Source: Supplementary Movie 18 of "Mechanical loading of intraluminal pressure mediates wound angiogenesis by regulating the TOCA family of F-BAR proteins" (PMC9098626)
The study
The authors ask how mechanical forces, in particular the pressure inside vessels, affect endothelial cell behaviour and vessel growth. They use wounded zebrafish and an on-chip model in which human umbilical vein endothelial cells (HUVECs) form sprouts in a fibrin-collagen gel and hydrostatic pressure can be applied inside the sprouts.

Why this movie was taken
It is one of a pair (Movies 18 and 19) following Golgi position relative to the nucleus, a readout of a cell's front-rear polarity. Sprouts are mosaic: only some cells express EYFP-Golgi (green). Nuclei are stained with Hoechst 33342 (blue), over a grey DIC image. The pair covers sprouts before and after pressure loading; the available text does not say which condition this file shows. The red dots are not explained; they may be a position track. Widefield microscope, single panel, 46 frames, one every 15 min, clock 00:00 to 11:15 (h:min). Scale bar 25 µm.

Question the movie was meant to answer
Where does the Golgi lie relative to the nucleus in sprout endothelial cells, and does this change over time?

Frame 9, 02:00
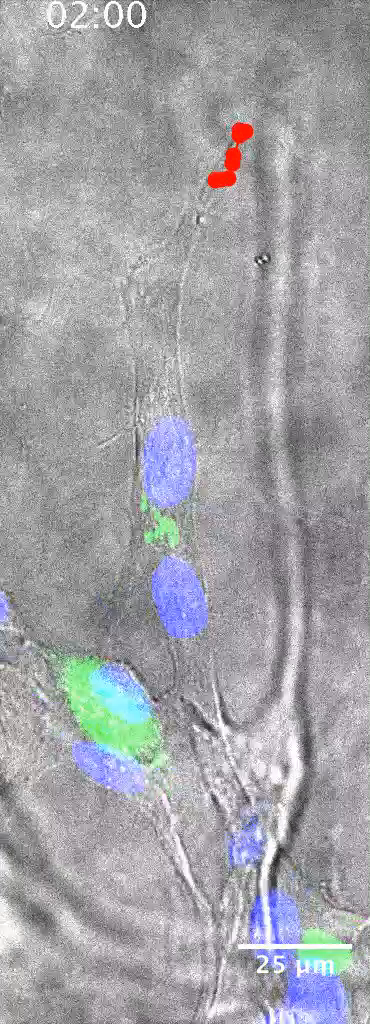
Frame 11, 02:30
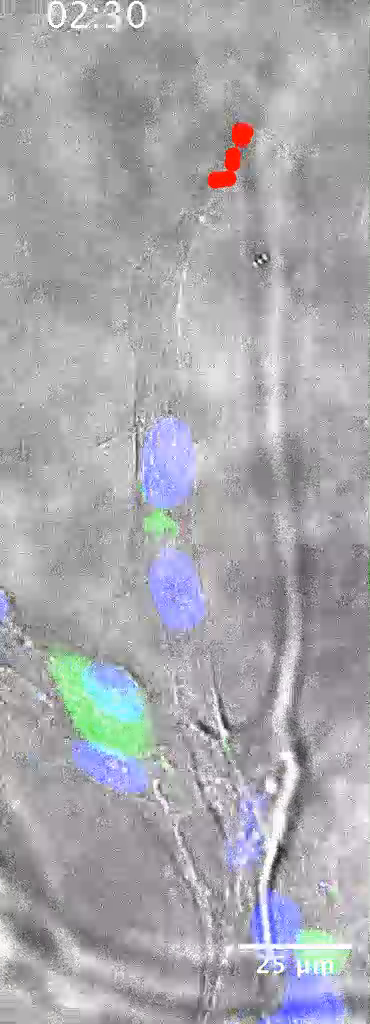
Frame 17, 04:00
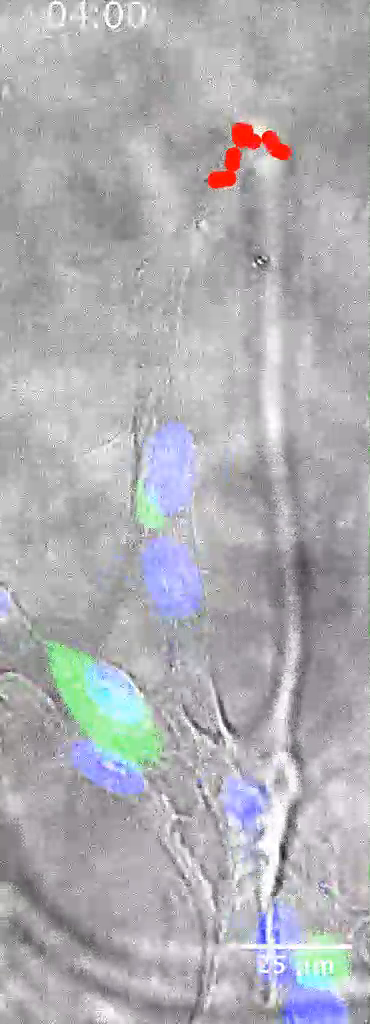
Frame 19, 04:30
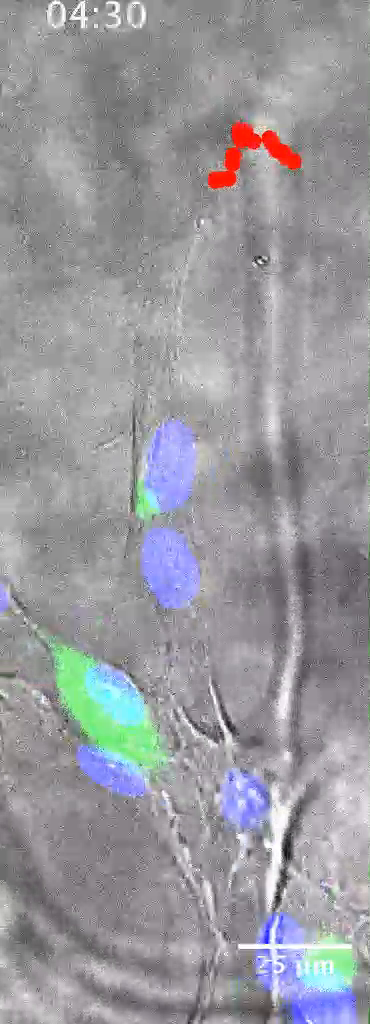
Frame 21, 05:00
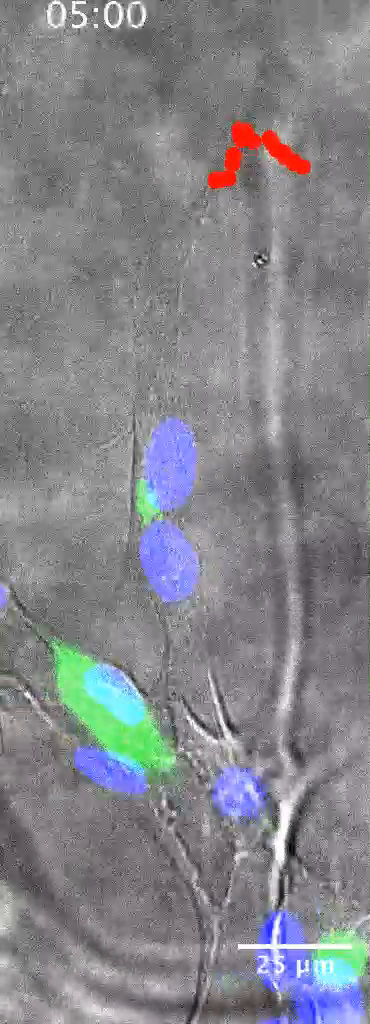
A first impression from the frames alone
The Golgi's side seems to predict, hours ahead, the side on which the follower's nucleus passes. Seen: at 00:00 the follower's nucleus lies slightly toward one side of the leader's axis. By 02:00, and clearly by 03:30–04:30, the EYFP-Golgi settles on the opposite rear flank of the leader's nucleus. The follower's nucleus then crosses the axis, abuts at about 06:00 and passes along the flank the Golgi took. Established: the centrosome and Golgi are mechanically linked to the nucleus through microtubules. Inference: if the follower owns this Golgi, it may choose the passing lane by sending its Golgi and centrosome into one gap and hauling the nucleus after them. The notes followed the front-rear axis but not this sideways choice.

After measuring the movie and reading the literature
Passing nucleus follows its own Golgi
In the one passing event filmed, a follower cell's nucleus overtakes the leader's nucleus on the side where the Golgi already lay, but the authors mark that Golgi as the follower's own and it lies along that nucleus's tilt from the first frame, so the "prediction" looks like the ordinary Golgi-in-front arrangement of a migrating cell.

This is one passing event in one sprout, so whether Golgi side predicts passing side cannot be tested; nor can the cause, for which no perturbation was made. What follows describes a single cell.

Before pressure is applied, a follower endothelial cell's nucleus climbs past the nearly still nucleus of the leader. The Golgi lies left of the leader's nuclear centre by 1.0 µm at 00:00, 1.9 at 02:00, 3.7 at 03:30 and 5.2 at 04:30, while the follower's nucleus moves from 3.3 µm right to the midline by about 04:15, then passes on the left. Nine of nine threshold settings agree. The Golgi reaches half its sideways shift 1.75 h before the nucleus does. The first reader's sequence is thus right, though "by 02:00" is too early and the masks merge at 05:15, not 06:00.

The Golgi is most likely the follower's. It is ahead of that nucleus in 46 of 46 frames, 11.5-19.4 µm away, while its axial offset from the leader swings from 20 µm behind to 25 µm ahead. Supplementary Fig. 9c marks the follower's nucleus as its partner. Against this, frame-to-frame steps do not separate the two owners, and there is no membrane label.

The side needs no special mechanism. In the first eight frames the follower's nucleus is already tilted about 14.7° left by two methods, the Golgi lies on that line (15.4°), and the net path runs at 14.0°. The match is looser in shorter intervals, differing by up to about 5°, and the early tilt overshoots the arrival point leftward by 2-9 pixels. Golgi ahead of the nucleus is the paper's own statement; in an oblique cell it reaches one side first (inference). Crowding may also press the Golgi into the left corner (inference).

Active hauling is untested. In Movie 19, the same cell under pressure, the Golgi goes 5.6 µm left of its nucleus while the nucleus shifts right, then returns about 1 µm left. That is a mixed result and pressure confounds it.

The nearest paper opened, PMC8963884, shows the nucleus-Golgi axis aligning with migration and states that it does not predict direction. Overtaking in sprouts is known, and endothelial polarity persists without centrosomes. What remains is one live example in which Golgi, nuclear tilt and passing lane share a side. Scoring many passings in which tilt and Golgi side disagree would decide whether the Golgi matters.

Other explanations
1. Golgi/centrosome selects the lane and hauls the nucleus: 8%. For: 1.75 h sideways lead in 1 of 1 event; in Movie 19 a small (about 1 µm) leftward return of the nucleus after the Golgi went left. Against: nuclear tilt already matched the route at 00:00; in Movie 19 the nucleus first moved right as the Golgi went left, under pressure. Untested.
2. Passive crowding, the Golgi pressed into the free left corner as the gap between nuclei closes: 10% as the main cause, likely as a contributor. For: Golgi moves about 15 px left (161 to 146) between 02:15 and 04:30 as the gap narrows and becomes a wedge. Against: already slightly left before.
3. Golgi belongs to the leader, repolarising rear to front: 4%. For: step correlations do not separate the owners. Against: 44 µm change in offset beside an almost still nucleus, and the authors' marking.
4. Artefact (drift, identity swap, compression): 3%. The two nuclei keep separate left and right lanes through the overlap and the leader is nearly still; frames 10-17 and 32 are visibly compressed, but the offsets hold over 9 threshold settings.
Chance: a left-left match in one event has a one-in-two probability if sides are random, so "predicts" is not established under any rival.

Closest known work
Nearest: PMC8963884 (opened in passages). In freely moving RPE1 cells the nucleus-Golgi axis aligns with migration (-10 ± 33°, 17 cells); protrusions precede polarised trafficking by about 20 min; a section is headed "The Nucleus-Golgi axis does not predict the direction of migration, but aligns when cells move effectively". Same: axis-motion alignment. Differs: single cells in 2D, no passing.
PMC6594931 (opened in passages): endothelial nuclei in aortic sprouts often overtake each other, modelled with anisotropic forces. Differs: no Golgi in the passages read.
PMC5898915 (opened in passages): HUVEC sprouts with Golgi in the sprouting direction; centrosome loss did not stop polarisation or movement, which weakens centrosome hauling. Differs: no passing side.
PMC9098626 (source, opened): the same cell, Golgi ahead.
PMC4654812 (abstract only): tip overtaking as a side effect of sprouting in models.
Left as new: one live example in which Golgi, nuclear tilt and passing lane fall on the same side.

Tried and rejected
Lagged correlation of sideways steps: -0.37 to 0.48 with no consistent peak; uninformative. Step correlation to assign ownership: weak for both nuclei. First scale-bar reading (33 px) was wrong; replaced by 114 px. A second event in the same movie: the bright green cell is filled with signal, so its Golgi cannot be placed; Movie 20 unsuitable. Separating Golgi side from nuclear tilt: impossible with one event in which both point left. Seven literature searches found no report relating Golgi side to nuclear passing side; the search covers only titles and abstracts.

